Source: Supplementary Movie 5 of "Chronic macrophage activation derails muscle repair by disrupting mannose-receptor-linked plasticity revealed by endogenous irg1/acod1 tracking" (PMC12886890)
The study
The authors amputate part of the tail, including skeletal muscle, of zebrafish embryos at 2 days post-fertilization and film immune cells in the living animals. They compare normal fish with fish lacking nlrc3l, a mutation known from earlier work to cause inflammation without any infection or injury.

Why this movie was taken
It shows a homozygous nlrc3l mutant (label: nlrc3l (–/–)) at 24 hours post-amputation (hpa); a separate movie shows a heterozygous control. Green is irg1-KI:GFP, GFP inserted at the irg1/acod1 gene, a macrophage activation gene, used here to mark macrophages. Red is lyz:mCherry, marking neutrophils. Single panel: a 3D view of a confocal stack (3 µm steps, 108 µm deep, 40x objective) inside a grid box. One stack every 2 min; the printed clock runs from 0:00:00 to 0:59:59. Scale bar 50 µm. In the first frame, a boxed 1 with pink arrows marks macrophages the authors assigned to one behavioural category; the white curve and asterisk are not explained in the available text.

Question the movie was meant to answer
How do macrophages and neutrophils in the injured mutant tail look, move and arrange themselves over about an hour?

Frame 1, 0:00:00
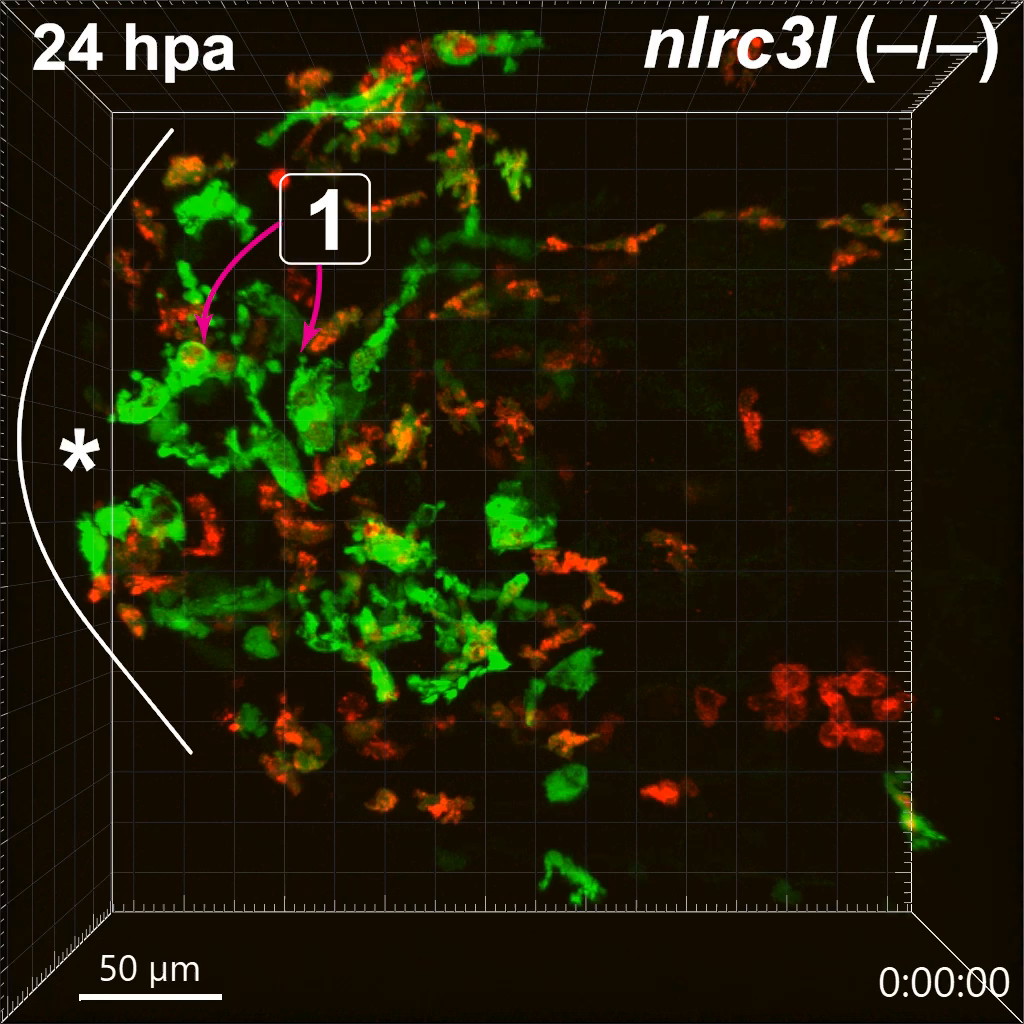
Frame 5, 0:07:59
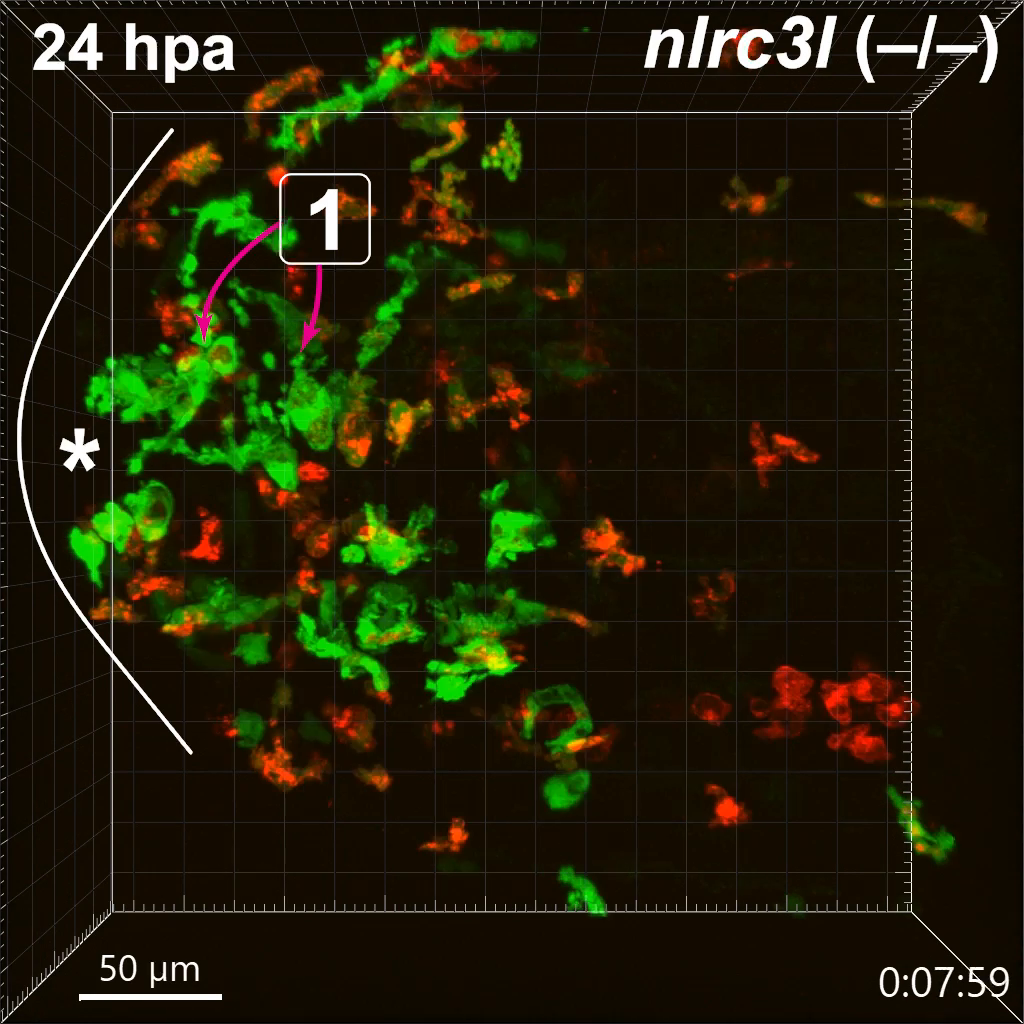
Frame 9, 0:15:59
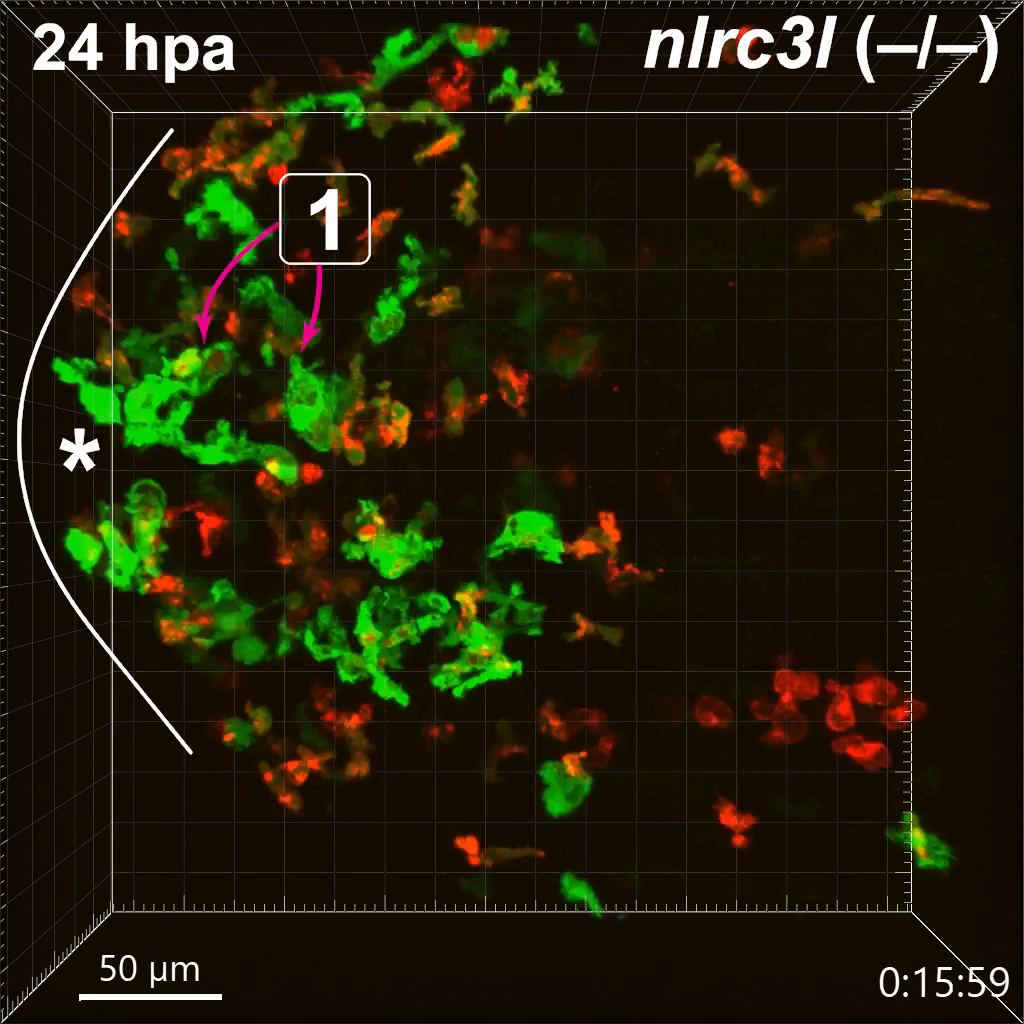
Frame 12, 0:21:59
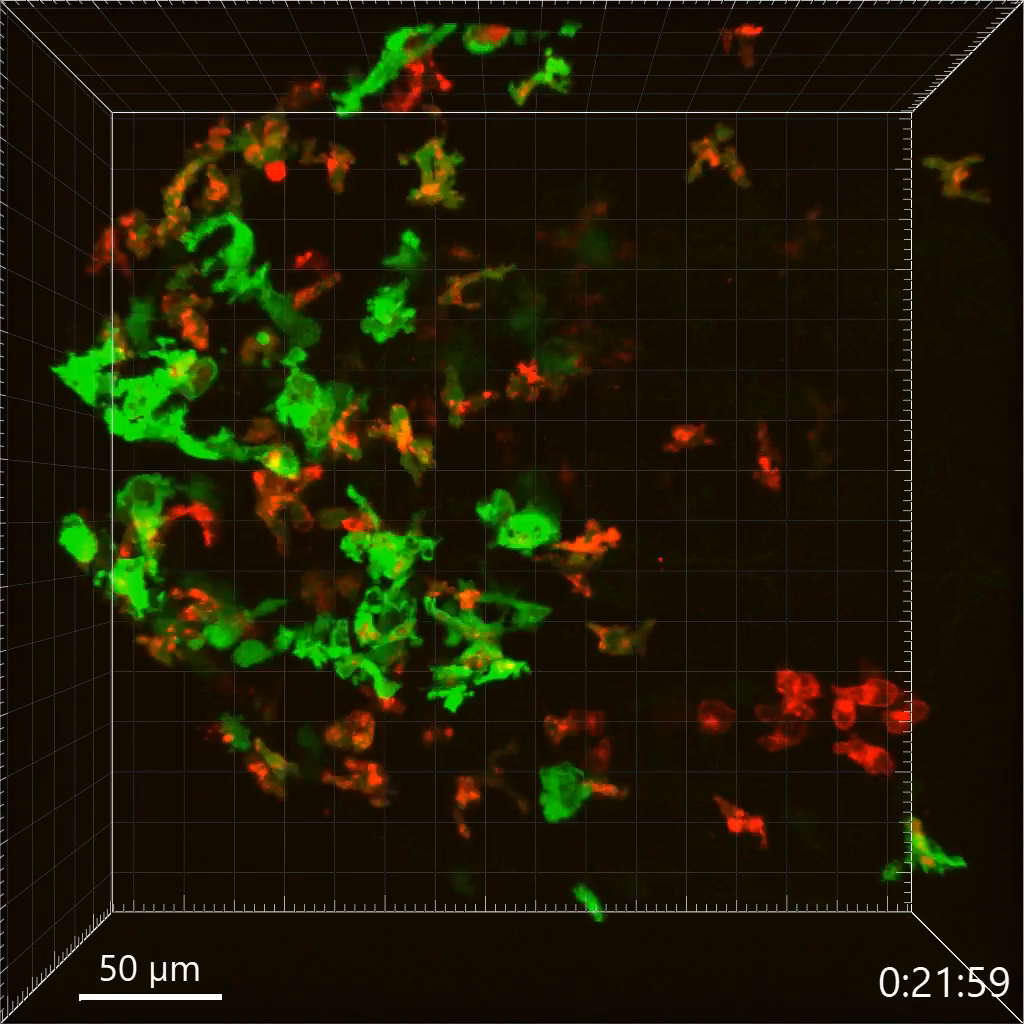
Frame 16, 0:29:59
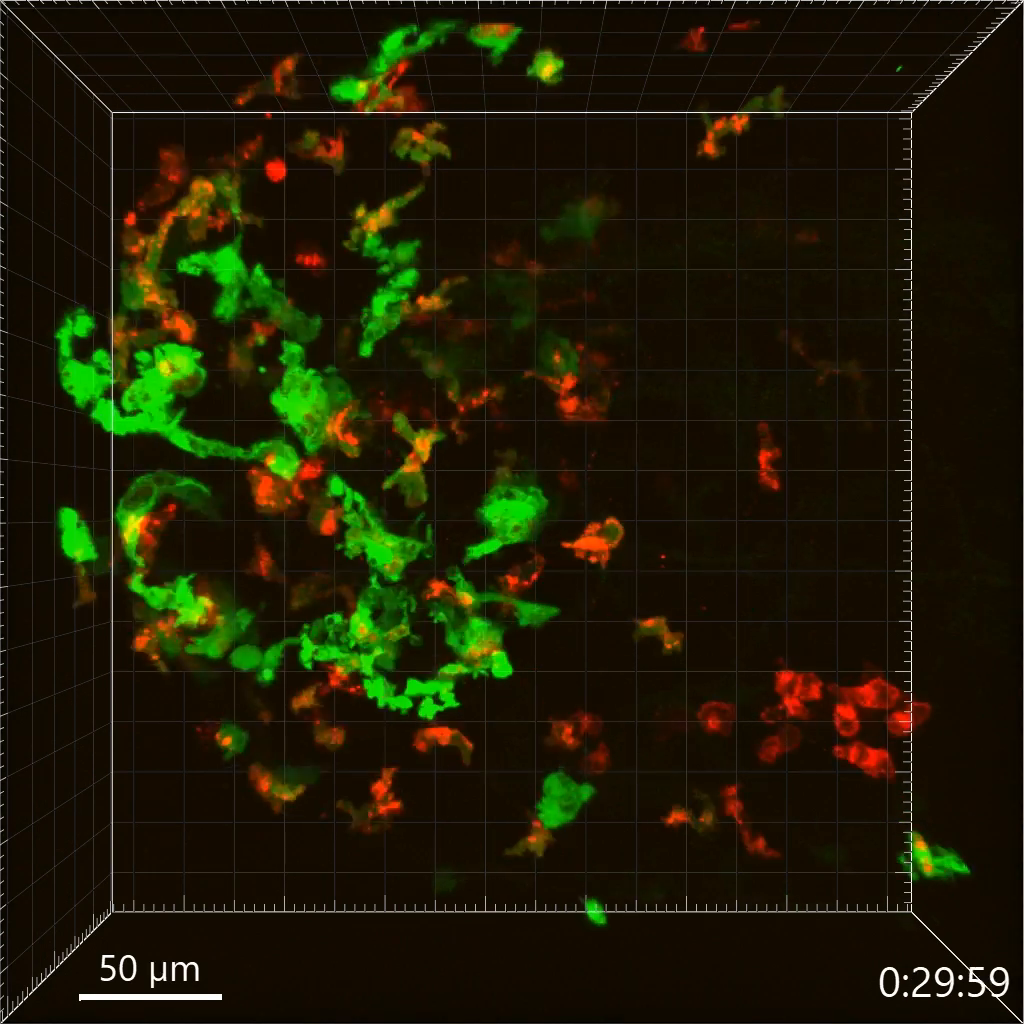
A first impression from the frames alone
GFP in lyz:mCherry cells depends on location: nearly absent in the rounded ventral group, common in scattered branched and elongated cells. Seen: throughout the hour the rounded, static ventral cells are mCherry-rich with almost no GFP, while many motile cells at the dorsal margin and farther trunkward show both signals across the whole cell body. Similar mCherry with different GFP argues against simple bleed-through. Inference: neutrophils may switch on irg1 once mobilised into inflamed tissue, or these cells may be a mixed-marker population. The pattern goes with shape and location and not simply with nearness to the wound, because distant motile cells are double-signal too. If true, irg1-KI:GFP is not macrophage-exclusive in this mutant.

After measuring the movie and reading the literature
Resting tail neutrophils lack the activation signal
In one injured mutant fish tail, a still cluster of about ten round neutrophils shows no detectable immune-activation signal, while most neutrophil-marked cells elsewhere in the tail show it weakly.

What could not be tested comes first. The movie is one rendered animal without a macrophage marker or bright-field, so cell identity, anatomy, depth and any switch over time rest on inference. No other movie gave a clean repeat.

Zebrafish neutrophils develop partly in a ventral blood-forming niche, the caudal hematopoietic tissue (CHT) (established knowledge). Here neutrophils carry mCherry, and GFP reports irg1, chiefly a macrophage activation gene, in an nlrc3l mutant a day after tail amputation.

The reported contrast is real. In each of seven frames, none of the 9-11 objects in the ventral group is above the green floor. In frame 16, 66 of 74 other red-dominant objects are, and 39 of 47 when those near bright green are left out. The difference holds at equal red brightness, and the ventral green follows red at a slope of 0.098, as display bleed would. The group also moves less: 0.43 against 1.20 um/min.

Several measurements limit this. Eleven of 118 outside tracks are also at the floor, as are some isolated dispersed cells. Speed and shape hardly predict green among other cells, so the first reader's shape rule is too broad: it is one group against most of the rest. Masks moved onto neighbouring tissue meet comparable green in 11-37% of placements, so overlap with macrophages inflates the counts, although isolated cells remain green over nearly their whole area. My fraction is well above the paper's 43% or 10.7%, because the cut-off is lower and overlap contributes.

The likeliest reading is CHT-resident neutrophils without irg1 and dispersed neutrophils with weak irg1. CHT identity comes from position and the label in Movie 2. No cell was seen to leave and turn green; birthplace or maturity could explain the split equally well, and some double-signal cells may be lyz-positive macrophages.

That irg1-KI:GFP is not strictly macrophage-exclusive is already in the paper: text, Fig. 4d, Supp. Fig. 11 with a separate mpeg1 channel, and irg1-positive neutrophil clusters with far fewer EGFP transcripts than macrophages. A reviewer raised it. Supp. Fig. 13, Fig. 5 and Fig. 6 do not address it. I found no split between CHT and tissue neutrophils. Supp. Fig. 11a shows a similar ventral row of round cells that looks mostly without green, too coarse to measure. Mouse work places Irg1 in neutrophils of inflamed colon, so this is a new case of a known kind.

Scoring the authors' existing BFP/mCherry/GFP stacks inside and outside the CHT would decide it.

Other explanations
(a) Display bleed alone, about 0.03: equal-red cells differ 3-4 fold in green; it does explain the residual ventral green. 
(b) Projection overlap with macrophages as main cause, about 0.08: chance overlap 11-37% is too low for 80/114 isolated trunkward objects that stay above after ring subtraction with near-full coverage, but it inflates the wound half. 
(c) Double-signal cells are lyz+ macrophages or a mixed-marker group, about 0.14: cannot be excluded here; Supp. Fig. 11a shows outlined irg1+ lyz+ cells, arrowed ones with little mpeg1:BFP, in other animals. 
(d) Depth loss of green in a deeper group, about 0.05: not measurable from the rendering; red is undimmed and cells are sharp. 
(e) Different birthplace or age of tissue and CHT neutrophils, rather than switch-on after mobilisation: not distinguishable here; lies inside the 0.7. 
(f) Engulfed GFP debris: opposed by near-full coverage of isolated cells.

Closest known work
Nearest: PMC12886890 (source, opened): same line and injury, weak irg1 in a subset of mutant neutrophils, mostly after injury. Left as new: only that one ventral round group is reporter-negative while most dispersed lyz+ cells are not. 
PMC12717350 (opened, passages only): mouse colitis; neutrophils in inflamed colon named as primary Irg1 source; also cites Irg1 upregulation in reverse-migrated neutrophils. Same kind of rule, other species, no live imaging; I did not confirm a marrow-versus-tissue Irg1 comparison. 
PMC11567624 (not opened, abstract): neutrophils are major itaconate producers in mouse Mycoplasma pneumonia. 
PMC10427629 (opened, passages only): zebrafish rostral- and CHT-derived neutrophils differ in migration and transcriptome; a search in it for acod1/irg1 returned nothing; supports the origin rival.

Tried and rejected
Bleed-through alone: rejected at matched red. Bleaching or drift: ventral ratio stays 0.10, outside ratio does not fall. Chance overlap: displaced-mask and ring tests leave the contrast but show 11-37% chance overlap. Graded shape or speed rule outside the group: only weak correlations. Movie 3 quantification: red objects overlap macrophages, ratios unusable. Movie 2: CHT G/R 0.01 (10-90%: -0.04 to 0.13) against 0.08 (-0.02 to 0.37), but BFP rises with it, so overlap can explain it. Low or negative ratios in frames 1-10 near x 200-320, y 235-330 are the printed arrows; removed in a check. Movie 6: no new angle.

